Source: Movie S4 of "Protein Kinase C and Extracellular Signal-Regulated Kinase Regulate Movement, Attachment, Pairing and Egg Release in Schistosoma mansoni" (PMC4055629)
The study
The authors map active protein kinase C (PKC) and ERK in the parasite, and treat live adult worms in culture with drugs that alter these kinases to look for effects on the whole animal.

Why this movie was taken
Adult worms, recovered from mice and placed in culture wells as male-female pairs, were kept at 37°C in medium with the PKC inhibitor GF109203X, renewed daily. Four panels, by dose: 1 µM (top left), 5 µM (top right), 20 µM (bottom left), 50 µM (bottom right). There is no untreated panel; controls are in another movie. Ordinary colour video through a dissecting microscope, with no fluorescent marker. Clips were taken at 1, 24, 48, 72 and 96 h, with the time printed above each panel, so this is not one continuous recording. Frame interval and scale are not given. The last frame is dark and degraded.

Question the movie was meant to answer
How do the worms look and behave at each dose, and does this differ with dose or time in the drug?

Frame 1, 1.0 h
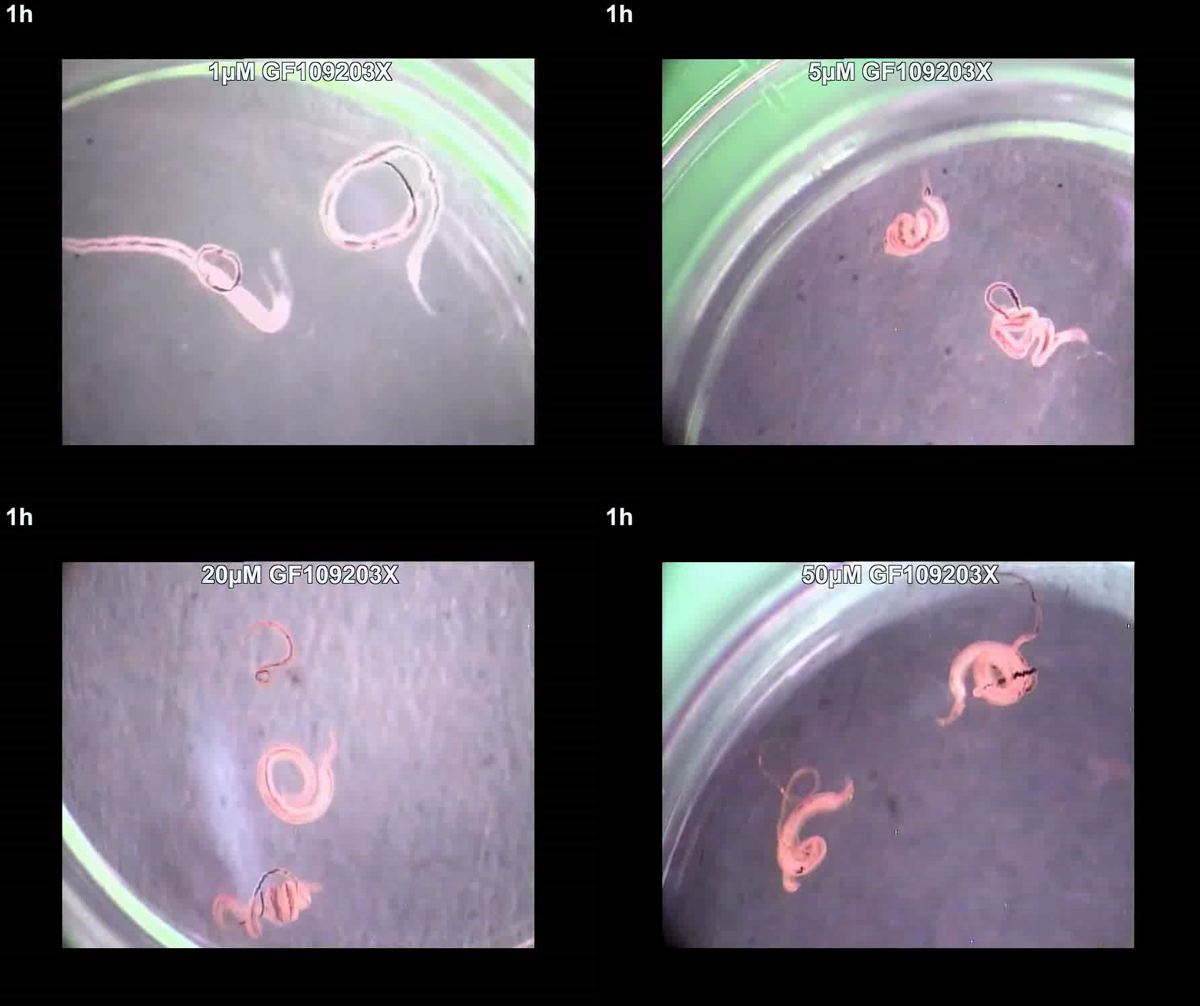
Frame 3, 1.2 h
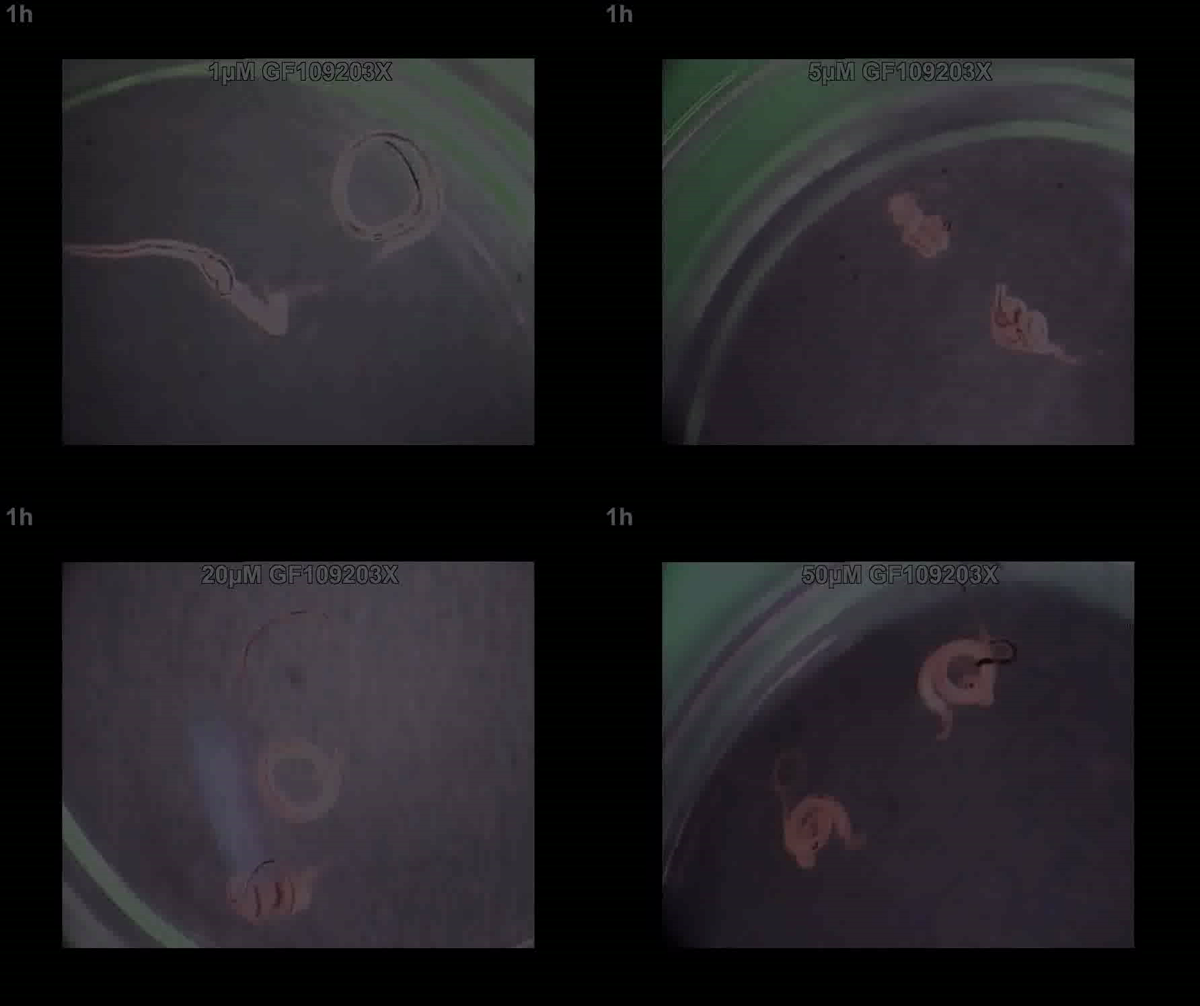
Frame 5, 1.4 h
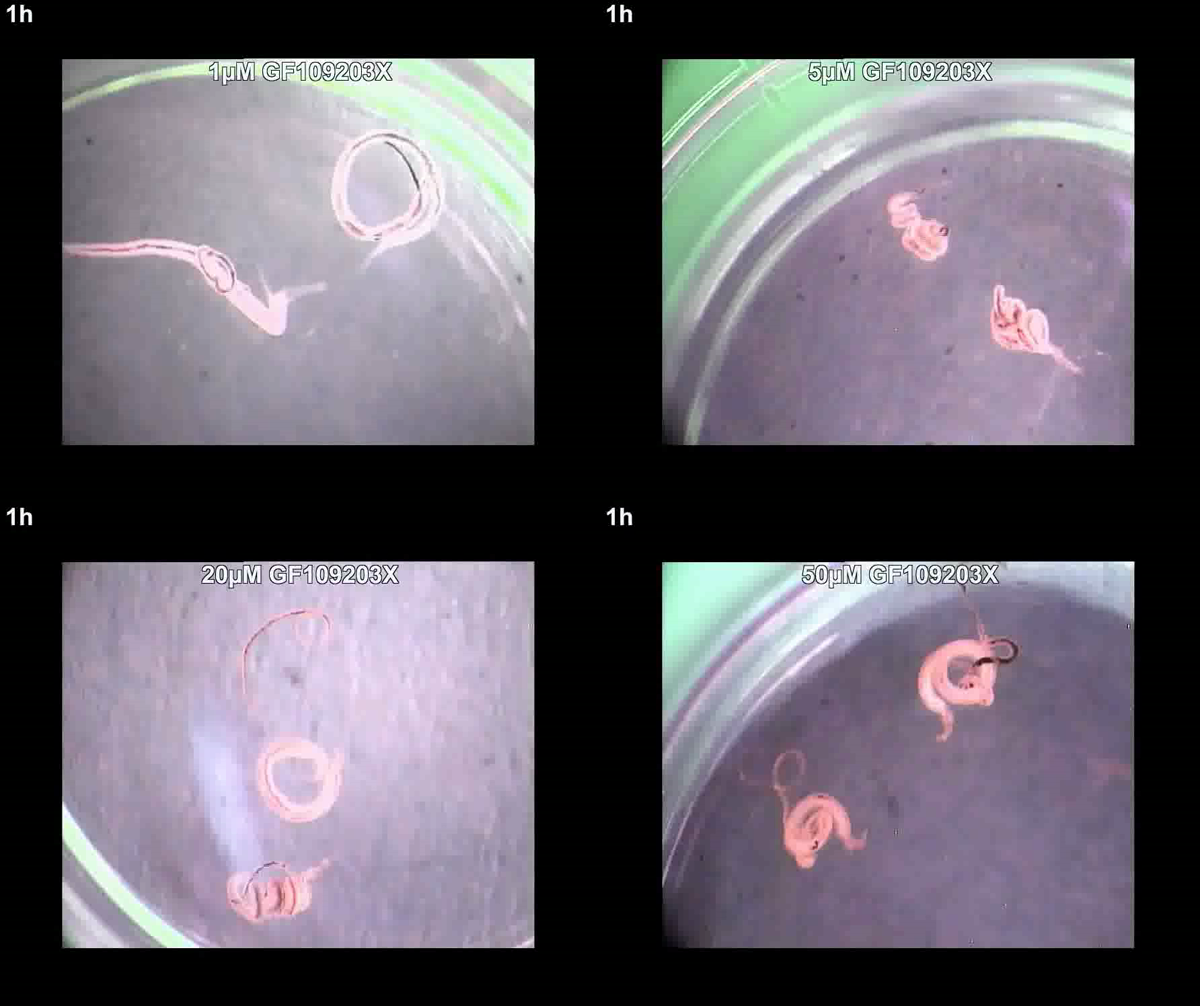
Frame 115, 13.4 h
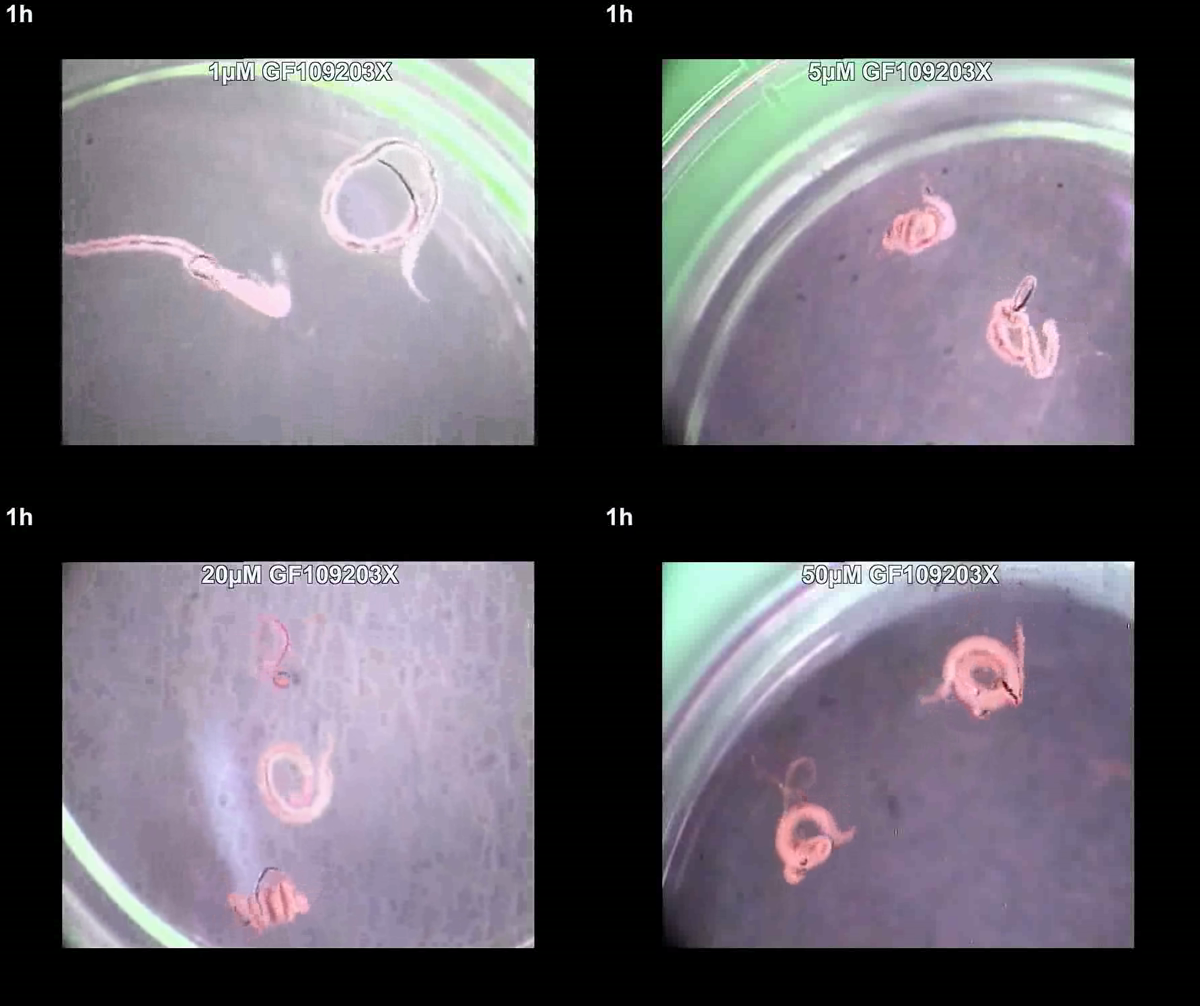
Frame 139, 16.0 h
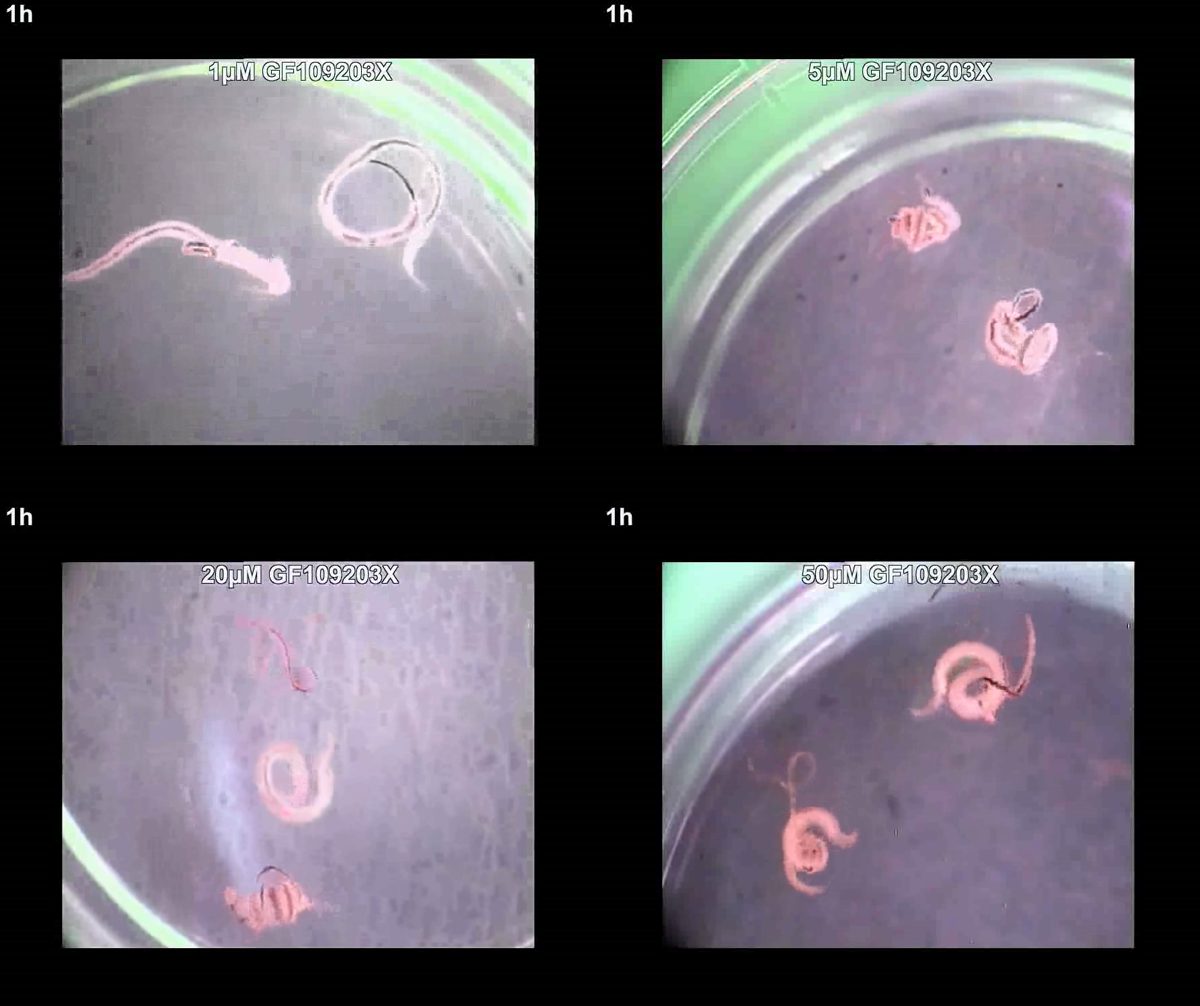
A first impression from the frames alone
Worm tint appears to follow dose: the drug may be colouring the tissue and reporting its own uptake. At 1 h the 50 µM worms are already salmon-orange, while the 1 µM worms are pale pink-white. From 24 h the 20 and 50 µM worms are orange to red, and most 5 µM worms are too, with one separated 5 µM male paler at 72 h. The 1 µM worms stay pink to white at 48, 72 and 96 h, under several different backgrounds. Bisindolylmaleimides such as GF109203X are themselves orange-red. Drug building up in tegument or parenchyma could therefore explain the tint, and the video would hold a crude per-worm uptake readout. That would help explain why effects take a day to appear and why individuals differ. The notes did not use this. White balance and lighting differ between clips, so the link to the compound is inference.

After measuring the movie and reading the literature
An orange drug may colour fluke worms
In these films, male or paired blood flukes in 5 µM or more of the kinase inhibitor GF109203X look more orange than nearly all untreated or otherwise treated flukes, probably because the drug, which absorbs blue light, collects in or on them, though nobody measured the drug in the worms.

No test in this footage identifies the pigment: drug extraction, a tissue spectrum, washout and fixed white balance are all missing. What can be tested is whether the orange colour is real and specific.

Blood flukes are normally pinkish-white with a dark blood-filled gut. I compared males and pairs with the floor of their own well, discarding clipped pixels. Excess yellowness passed 8 units in 15 of 15 clips at 5 µM GF109203X or more, in 1 of 5 clips at 1 µM, and in 1 of 21 clips without the drug. On neutral backgrounds the count is 11 of 11 against 0 of 9. The one other movie with this drug shows the same tint. So the tint is real and largely specific to this drug.

It does not follow dose smoothly. The 1 µM worms cannot be told from undosed worms, and 5, 20 and 50 µM are not ranked. At 1 h, 20 µM is weak in this movie and strong in Movie S5, so camera conditions or coiling limit any per-worm reading. The 'paler' 5 µM male is nearly as blue-absorbing as its neighbours. Other results also weaken the case: blue-over-green loss overlaps with some U0126 clips, one PMA clip is borderline, and some thin worms without GF109203X look tan. Females were not compared with undosed single females.

The best explanation, about three in four, is the drug's own colour. Blue is lost most, then green, and the compound is measured elsewhere by absorbance at 462 nm and red emission. Tissue damage is weaker: U0126 and PMA males that separate stay white or pink, and 5 µM pairs are orange while moving. Blood may redden females. Inside tissue or on its surface cannot be told.

The proposed use as an uptake readout is not supported, and slow uptake is not needed to explain a delay, since 94% of males had detached within 1 h at 20 µM. The text searched and Figures 6 and 8-10 do not mention colour or uptake. The nearest known result is mass-spectrometry imaging of imatinib reaching the male within 5 minutes, so uptake itself is no surprise. What remains is an unremarked tint and a practical caution for image scoring of treated worms (inference). With few, author-selected clips, interest is modest.

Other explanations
1. White balance, exposure or lighting alone: about 0.06. It does move clips: U0126 1 µM 48 h gives 12.7 on an overexposed purple field (exposure is my inference; the worm may really be tan), and GF 1 µM 24 h on purple gives 11.3. Against it: complete db separation on neutral grey (11 of 11 v 0 of 9) and a drug term that survives background adjustment.
2. Damaged or dying tissue changing colour: about 0.10. U0126 and PMA males that separate and detach look white or pink, and 5 µM pairs are orange while moving. But damage from GF may differ in kind, and some thin PMA worms look tan.
3. Host blood or haem: about 0.07 for males. Expulsion at 20 µM is real in S5. Control pink has blue-minus-green near zero (-0.08 to 0.04), unlike the GF males; it may explain redder females. No haem measurement exists.
4. Coiling or thickness: about 0.02 as sole cause. It may add to colour at 1 h, but open single-ring 20 µM males at 24-48 h are strongly orange.

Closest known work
Nearest: PMC8007518 (opened), mass-spectrometry imaging of imatinib in S. mansoni couples; drug at the tegument and faintly inside the male by 5 min, none in the female then; detachment at 1 h. Same: kinase inhibitor taken up fast by these worms. Differs: drug measured directly; other drug, 100 µM.
PMC7698893 (opened): same compound, BIM-I, measured by absorbance at 462/448 nm and fluorescence 440/660 nm in nanoparticles. No worms.
What is left as new: only the unremarked orange tint of GF109203X-treated schistosomes in published video, and the caution that it may confound image scoring.
PMC8879451 (opened): review of kinase inhibitors in schistosomes; passages found do not mention GF109203X.
PMC5746282 (opened): ruthenium complexes; passages found report no worm staining.
PMC2074754 (opened) and PMC9653884 (opened): bisindolylmaleimides in cells and with calmodulin; passages found give no colour.
PMC7519985 (not opened, abstract): equates bisindolylmaleimide I with GF109203X.
PMC7779637 (not opened, abstract): kinase inhibitor distribution in Fasciola.

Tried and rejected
A first segmentation caught rim glare and missed pale or dark worms; replaced by a check, whose masks were viewed and still include some stray background. PMA 48 h and 96 h were dropped after viewing because the mask caught the rim or worm fragments. Six U0126 panel-clips and PMA 1 h were not boxed. Absolute hue was rejected because backgrounds shift it. Tests that came out against the reader: graded dose from 5 to 50 µM, rise with time, and the 'paler' male as uptake variation. A male-female difference in blue-over-green loss (15 males 0.14-0.34 including one at 1 h; 9 females -0.04 to 0.13) was seen but not read as uptake, because gut blood confounds it and sex was judged by eye. Ten literature searches found no report of this tint.

